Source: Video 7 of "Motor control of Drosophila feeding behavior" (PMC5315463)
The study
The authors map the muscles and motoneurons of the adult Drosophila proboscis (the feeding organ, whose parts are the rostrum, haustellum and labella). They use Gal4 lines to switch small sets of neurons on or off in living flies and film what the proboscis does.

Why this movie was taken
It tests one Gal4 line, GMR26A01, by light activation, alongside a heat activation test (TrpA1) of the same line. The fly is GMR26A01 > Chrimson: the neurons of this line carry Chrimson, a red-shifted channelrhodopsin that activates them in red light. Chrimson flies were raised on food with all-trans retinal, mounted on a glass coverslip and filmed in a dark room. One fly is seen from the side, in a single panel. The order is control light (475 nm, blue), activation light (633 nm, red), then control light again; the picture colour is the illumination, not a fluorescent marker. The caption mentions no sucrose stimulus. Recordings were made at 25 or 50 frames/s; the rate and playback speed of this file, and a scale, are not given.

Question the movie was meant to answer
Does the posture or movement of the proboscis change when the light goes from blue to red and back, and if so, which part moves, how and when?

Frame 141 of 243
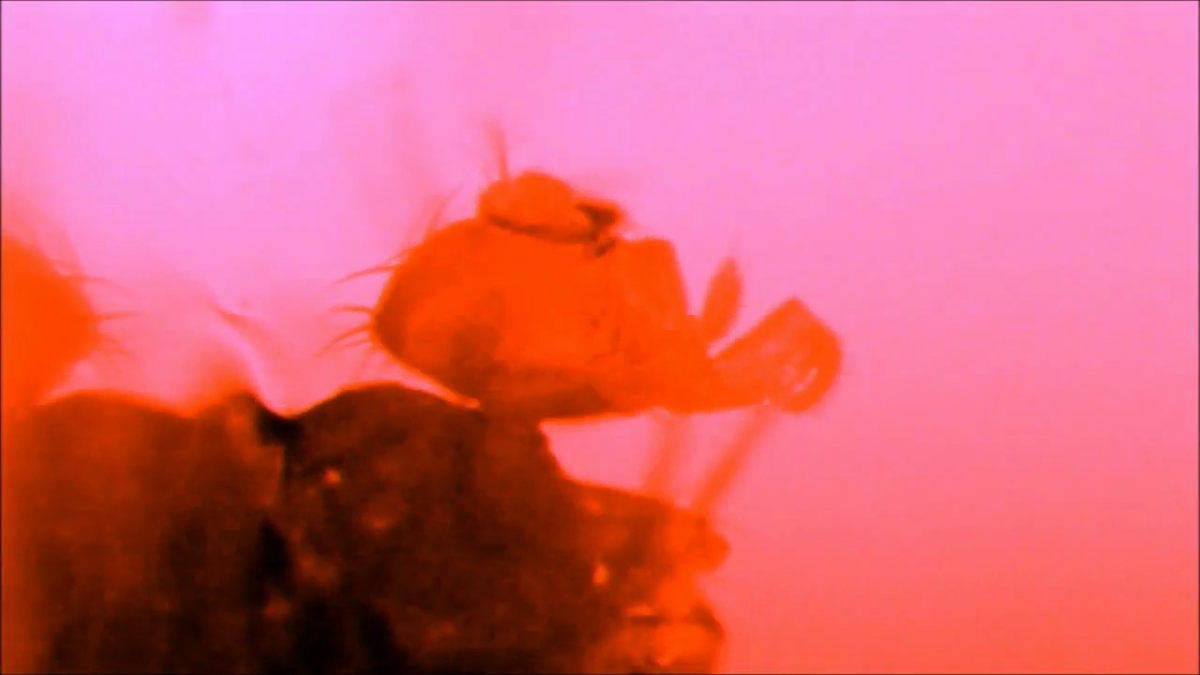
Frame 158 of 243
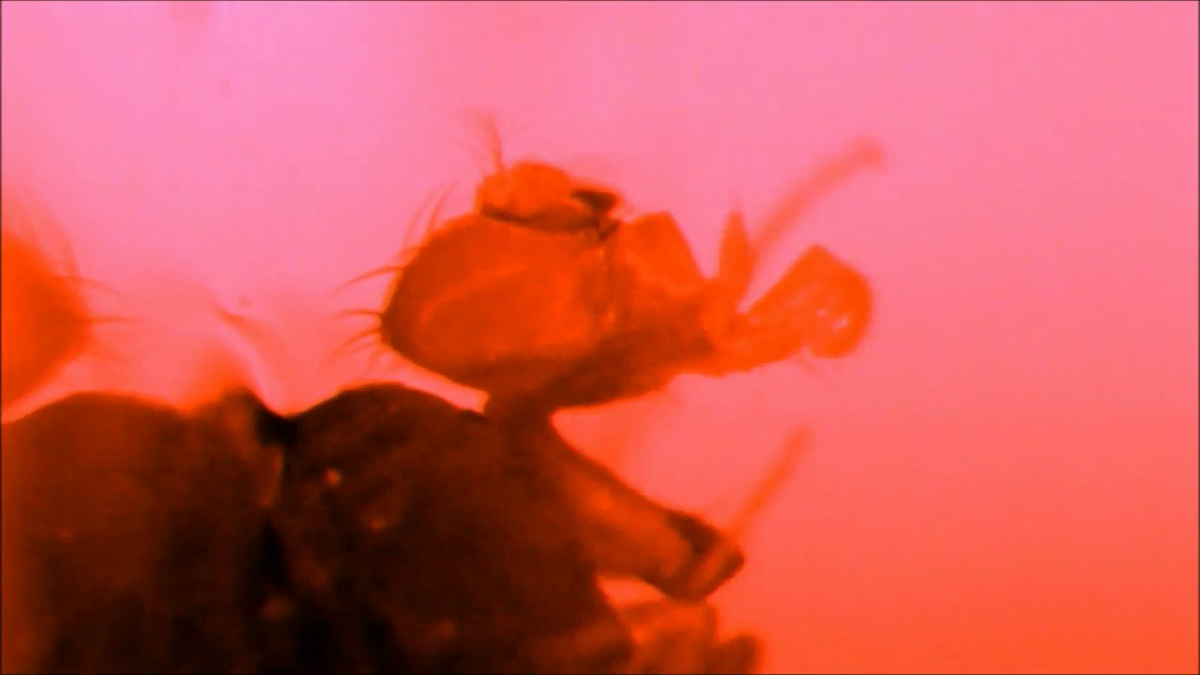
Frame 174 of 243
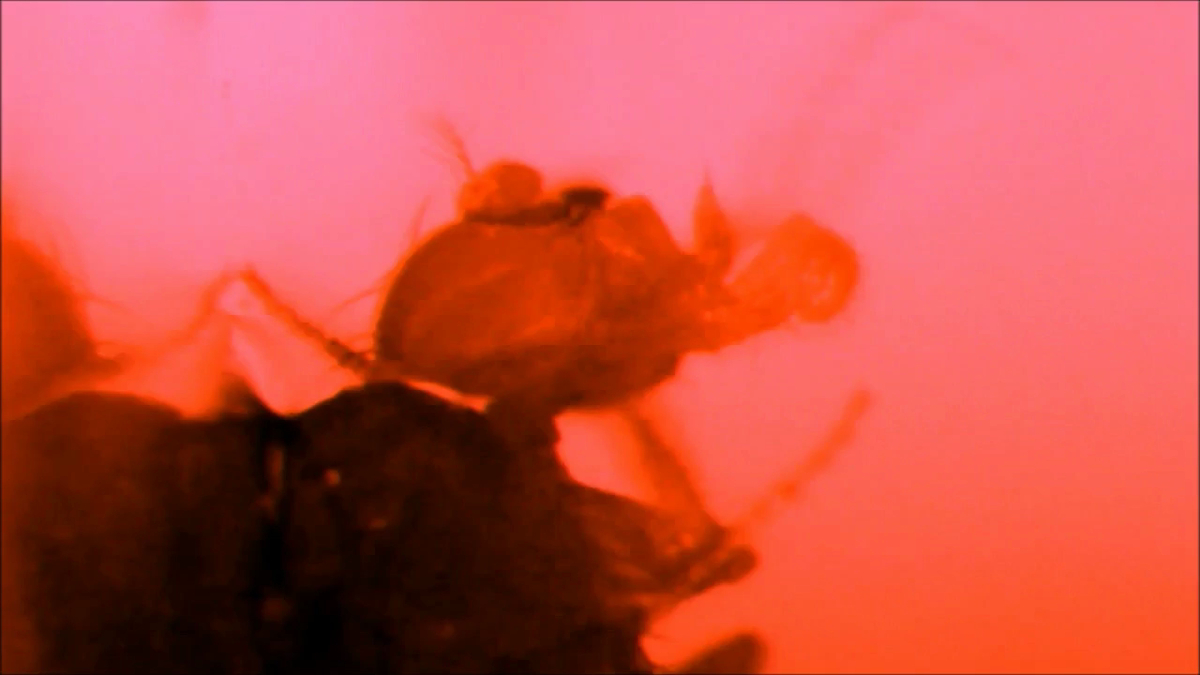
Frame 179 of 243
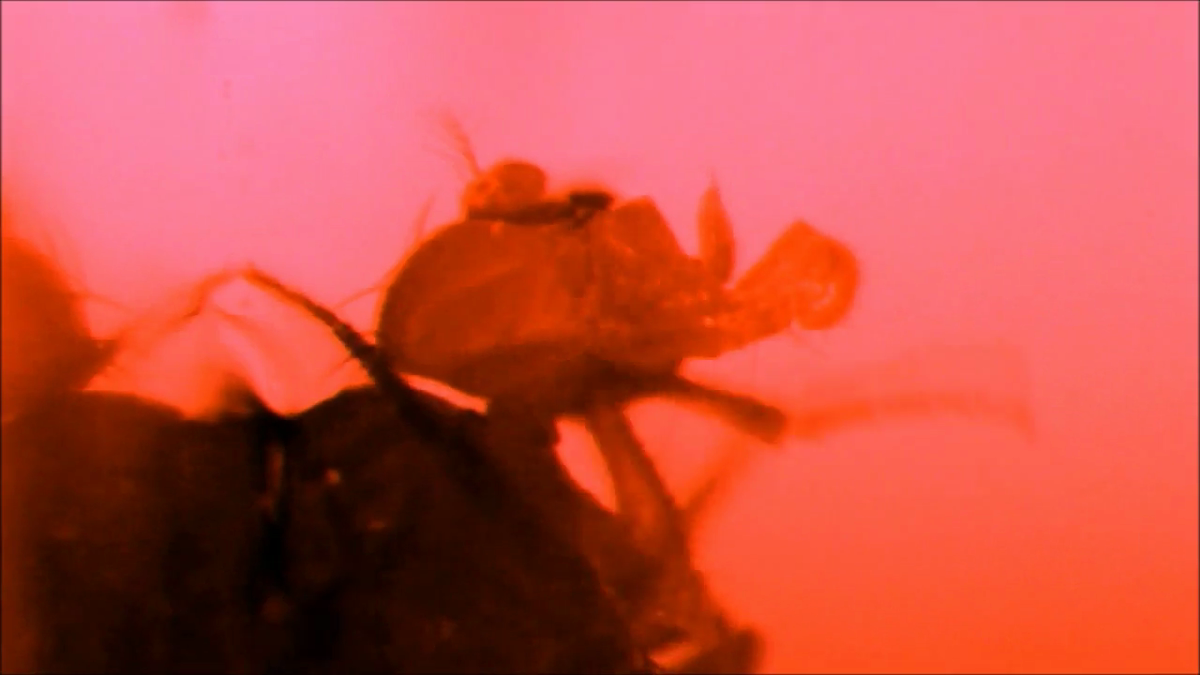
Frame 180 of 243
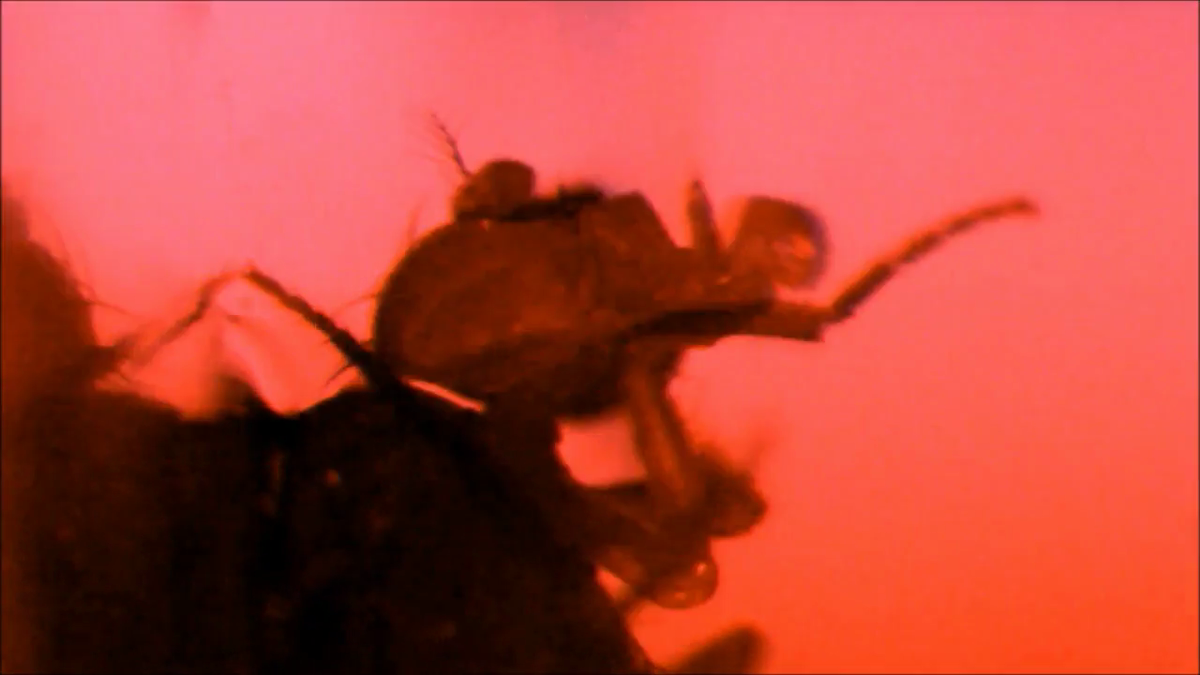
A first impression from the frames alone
Partial proboscis posture: rostrum fully out, haustellum stuck part way, labella not spread. Seen: after the rostrum swings out, the haustellum opens only to about 40-46 degrees from the palp (from the notes), still points upward, and keeps that angle while the rostrum stays out. No clear labellar spreading is visible. From the notes, the angle in the study's sugar-evoked wild-type extension is nearly 90 degrees. Inference: the line may recruit rostrum protractors but not the haustellum extensor or labellar muscles, with the partial opening a passive mechanical consequence of protraction. This would show that the joints can be commanded separately, so the normal sequence needs separate motoneurons.

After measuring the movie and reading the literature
Fly feeding arm out, outer segment barely unfolded
Red light on the labelled neurons makes this fly's feeding arm swing out and stay out, but its outer segment unfolds far less than when a fly reaches for sugar; the source paper shows this pose and calls it extension of the outer segment.

In one fly, GMR26A01 > Chrimson, red light brings the proboscis out and keeps it out. The first reader saw a protracted rostrum, a haustellum stuck part way and closed labella. The pixels agree. Red light starts at frames 123-125 and the proboscis is out by 133-134. On unique frames the palp-haustellum angle is about 41 degrees up to frame 159 and 47.9 +/- 2.1 degrees in 160-179. It creeps, so it is not strictly held, and the rostrum turns out by about 17 degrees more after allowing for head pitch.

How partial is it? In one wild-type fly the same angle is 36 +/- 6 degrees when the rostrum has merely lifted and 95-100 degrees when the haustellum is unfolded. The opening here is thus 3-8% of that travel early and 20-24% late. The early value cannot be told from no opening at all.

Repetition is incomplete. Two of three other GMR26A01 movies hold the pose (Video 6, 47-50 degrees; Video 9, 31-51 degrees). In Video 10 it comes and goes: 48-58 degrees when open, but folded in four frames viewed. Hand angles are poor in folded poses, so I draw nothing from GMR18B07.

The cause is untested in the movies. The source paper's data speak against driven rostrum protractors: the motoneuron left by cha-Gal80 is MN2, silencing stops haustellum extension in 24/25 flies, and latency to rostrum lifting is normal. Other data speak against the paper's own reading. With cha-Gal80 the effect falls to 0/24 and 4/67, from 38/53 and 37/49, which the authors ascribe to weak expression. McKellar and colleagues later gave haustellum extension to mn4 and rostrum retraction to 2D, and saw haustellum opening with mn9, possibly by coupling. A fly with nearly one MN2 labelled still extends to that side. I therefore cannot decide between active, weak extension and passive opening. Separate command of the joints is not shown here, since both move; it is already reported in both papers.

Verdict: a real pose, visible in Figure 6A and reported as haustellum extension. What I did not find there is its small size and the rostrum movement. The test needed is both joint angles for mn2D-only and mn4-only lines beside GMR26A01, with and without cha-Gal80.

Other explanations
These overlap, so the figures need not sum to one.
1. First reader's: rostrum protractors driven, haustellum extensor not, opening passive. For: rostrum moves out; opening is only 3-24% of wild-type travel; mn9 activation opens the haustellum too, called possible coupling, in the 2020 atlas. Against: no muscle 9 MN reported in the line, rostrum latency normal on silencing, haustellum extension lost on silencing. A comparison with GMR18B07 (31-33 +/- 10 deg) first seemed to argue against passivity; I withdraw it, because in folded poses the edge marked is partly labella: three visibly folded Video 10 frames read 39-48 deg. About 0.25.
2. Cholinergic interneurons of the line drive part of the programme. For: cha-Gal80 result. Against: a responder with nearly only one MN2 labelled extends to that side. About 0.35.
3. Projection: not measured in this fly (no second view); similar pose in other flies. About 0.07.
4. Leg support: pose present in leg-free frames 142, 149, 153, 173. About 0.03.
5. Weak activation: no dose series; TrpA1 pose alike. About 0.15 as a contribution.

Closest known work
PMC5315463 (source; passages, six figure files whole or in part plus Fig 5-s1, and the supplement opened): same line and pose, called haustellum extension; no angle. PMC7316511 (McKellar 2020; passages opened): single proboscis MNs activated and silenced, rostrum and haustellum angles measured separately; mn4 extends the haustellum without the rostrum, mn9 moves both, 2D and 2V retract the rostrum; states differences from the 2017 paper. So separate command of the joints is already known. 26A01 is not found in its text. Left as new: only the measured smallness of the opening and the accompanying rostrum movement in this line.

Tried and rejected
My first description, 'half unfolded', ignored the 36 deg starting angle and is withdrawn. The GMR18B07 comparison as evidence against passive opening is withdrawn. Head pitch does not alter the palp-haustellum angle. Repeated frames and changing exposure were handled by unique frames and per-frame thresholds. Leg-affected frames 163, 168, 174, 180 were left out. The first head registration failed and was redone. An automatic distal-edge measure was spoiled by legs. Resting angle cannot be measured as the palp is hidden. Angles outside the main movie are hand-marked, with 5-12 deg error.

